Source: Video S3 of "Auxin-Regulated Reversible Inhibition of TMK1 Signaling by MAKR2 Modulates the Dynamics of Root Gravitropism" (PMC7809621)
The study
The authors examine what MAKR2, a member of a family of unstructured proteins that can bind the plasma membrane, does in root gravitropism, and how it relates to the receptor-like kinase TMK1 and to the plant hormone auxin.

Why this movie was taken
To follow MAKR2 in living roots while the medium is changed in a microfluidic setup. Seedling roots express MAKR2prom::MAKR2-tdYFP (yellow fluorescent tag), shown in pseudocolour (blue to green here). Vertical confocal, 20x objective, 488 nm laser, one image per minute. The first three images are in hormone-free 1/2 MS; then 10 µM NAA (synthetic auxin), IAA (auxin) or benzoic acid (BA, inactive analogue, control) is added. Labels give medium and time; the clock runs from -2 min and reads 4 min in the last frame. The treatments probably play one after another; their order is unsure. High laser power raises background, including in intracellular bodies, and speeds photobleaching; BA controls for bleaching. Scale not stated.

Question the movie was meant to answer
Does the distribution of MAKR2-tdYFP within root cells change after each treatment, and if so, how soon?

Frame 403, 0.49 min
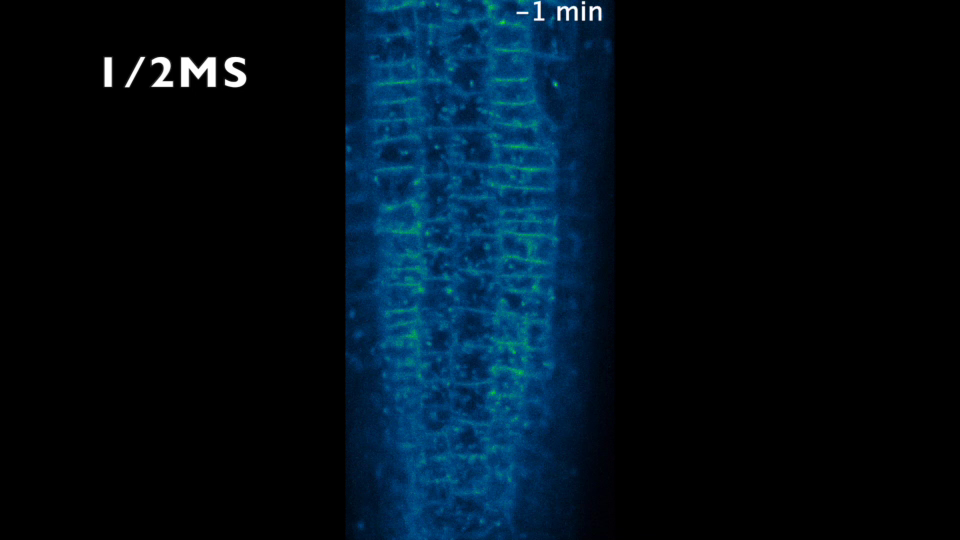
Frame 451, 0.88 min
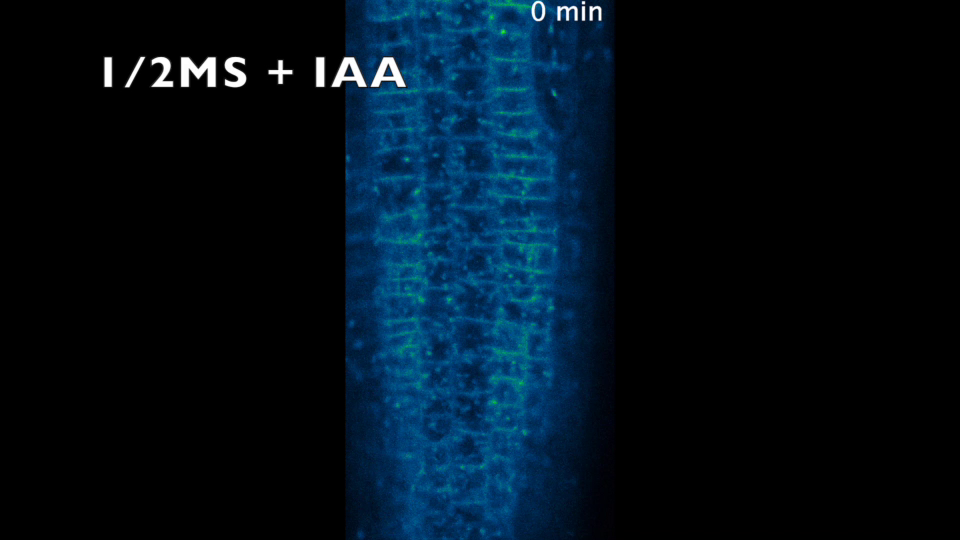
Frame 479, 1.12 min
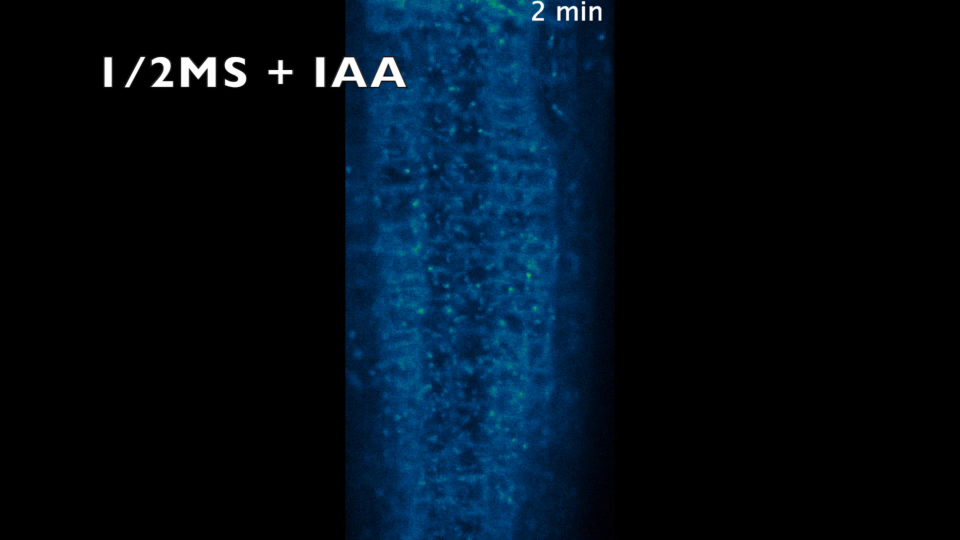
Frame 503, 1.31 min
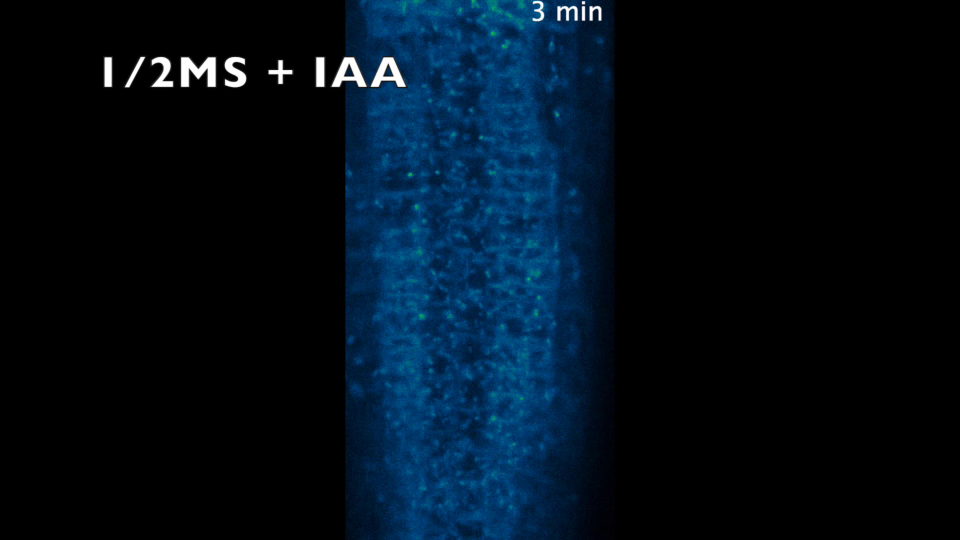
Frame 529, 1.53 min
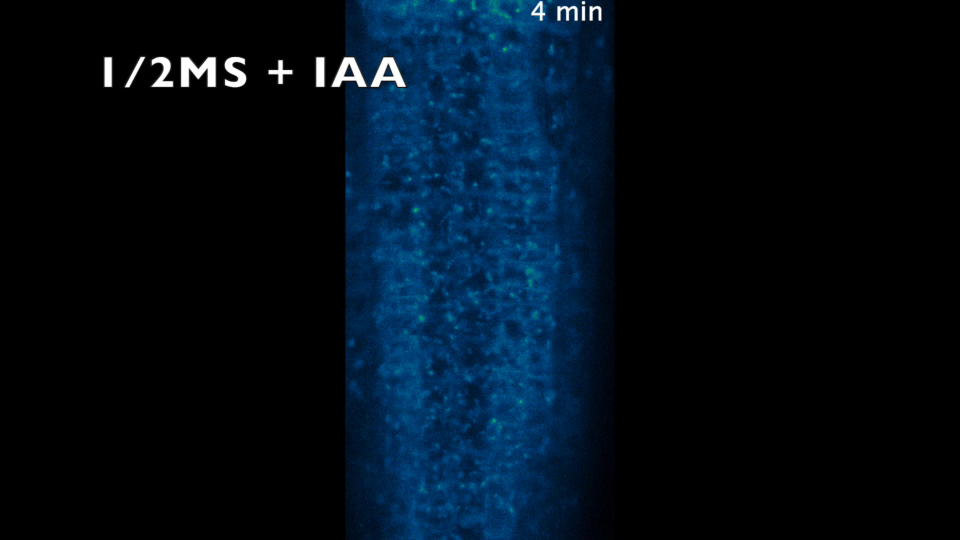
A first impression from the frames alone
Most of the visible MAKR2 release is complete by the first image after IAA. Frames: end walls are still sharp at 0 min. By 1 min they are mostly diffuse, and they stay so at 2 min while many dots remain crisp. The benzoic acid root keeps distinct walls to 4 min. Inference: auxin switches membrane attachment within one sampling interval, leaving a new plateau rather than a slow decay. Known: new transcription and translation are too slow to be the likely cause. The true half-time could be seconds. Focus change or local YFP quenching could contribute, because the interiors hold rather than brighten.

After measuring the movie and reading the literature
MAKR2 membrane signal drops within one image after auxin
In one auxin (IAA)-treated root, sharp MAKR2 lines between cells lose a large part of their contrast by the first picture after treatment and then change little; the paper already shows this fast release, and its pooled plot shows a slower continuing fall.

Limits first. There is one root per treatment, no membrane marker, no images faster than one per minute, and no mutant in this movie. The pooled plot in the paper counts against a completed switch.

What is seen: in the IAA root, MAKR2-tdYFP end walls are sharp to 0 min and faint from the next image, while intracellular dots stay crisp. Of 60 walls chosen at 0 min, 43 lose over a quarter of their contrast by 1 min, against 7 of 60 with benzoic acid. The response is uneven: 34 of 52 walls in the right file, 20 of 34 in the left, 19 of 59 in the centre. Choosing walls in the later image lowers the count to 18 of 60 (benzoic acid 2 of 60), so the true loss lies between about 25 and 40%. Averaging both directions, the next three intervals are flat. Roughly half of the wall contrast above the between-wall null remains: the release is partial.

Blur is an unlikely sole cause. To fade the walls this much, blur would widen dots from 1.7 to about 3.1 pixels; they stay at 1.6. Wall area falls 36%, against 9% with benzoic acid. But walls do widen slightly, and a change of plane cannot be fully ruled out without a marker.

The switch idea is weaker. In Figure S4A, IAA medians keep falling after the first treated point, and benzoic acid also drops there. Against that control, a quarter to a half of the IAA loss is in the first step (my reading). The labels give one-minute steps while S4A gives two. The NAA root drops abruptly too, but at 2 to 3 min (39 of 60 walls), in a root that drifts and fades before treatment; whether that delay is biology is open.

The paper itself supplies the explanation. Figure 4B shows loss after 1 min of IAA and not benzoic acid; the text says within 2 min. Cycloheximide and MG132 do not prevent release after NAA. Kinase-dead TMK1 holds MAKR2 at 5 min and less fully at 30 min of 10 uM NAA. Those tests support a non-transcriptional, TMK1-dependent route; they do not cover the first minute, where rapid auxin depolarisation could also act.

The finding is real in this root, is already in the source paper, and leaves only small details as new: a flat level after the step and a weaker centre file. Both need replicate roots.

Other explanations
1. Focus change at medium exchange: about 12% as main cause. For: walls widen 1.82 to 2.04 px; track correlation falls 0.91 to 0.87 (it would also fall if walls vanish); S4A shows BA dropping at the same point; NAA's abrupt drop comes in a drifting root. Against: the blur simulation and dot sharpness, lost wall area, coarse layout correlation 0.971 against 0.973 in BA. Caveat: the simulation is two-dimensional and dots are re-chosen in each image, so a change of z plane is not fully excluded.
2. Bleaching: under 3%. BA loses 8% over the same step.
3. Local or cytosolic YFP quenching: about 5%. Flanks fall only slightly more than in BA (5% against 2%); no pH-insensitive tag.
4. Auxin depolarisation loosening electrostatic binding, instead of TMK1 phosphorylation: about 10%, as a route to release, not an alternative to it. Auxin depolarisation depends on AUX1. Against: kinase-dead TMK1 holds MAKR2 at 5 min NAA, though 10 uM at 30 min still releases part of it. The first minute is untested.
5. Display or splice artefact: about 1%.

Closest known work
PMC7809621 (source, opened): nearest; same movie, same claim of auxin-specific release by 1-2 min. Left over: flatness after the step in one root, and the weaker centre file, neither discussed there.
PMC11427834 (opened, passages): review of rapid auxin responses; cites the source for MAKR2, with no finer kinetics in the passages read.
PMC6344447 (opened, passages): auxin depolarisation depends on AUX1, not ABP1; different readout, a rival route.
PMC10264606 (not opened, abstract): growth inhibition within 2 min of auxin; same time scale.
PMC7410848 (not opened, abstract): auxin-induced TMK1 nanoclustering.
PMC11558545 (not opened, abstract): BKI1 leaves BRI1 on brassinosteroid signalling; similar inhibitor release.

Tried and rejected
Selection test: choosing walls in the later image cuts the IAA count from 43/60 to 18/60, so the 40% figure is an upper value; seeding at -2 min instead of 0 min gave similar steps (0.54, 0.52). My first reading that NAA declines only gradually was wrong: it has an abrupt 2-3 min drop. Regional shares vary. Global line filters agreed in direction but include dots. BA between-wall null fits diverged and were not used. My first statement that kinase-dead tests ran only at 30 min was wrong; S5A includes 5 min. Searches for MAKR2 kinetics found only the source.

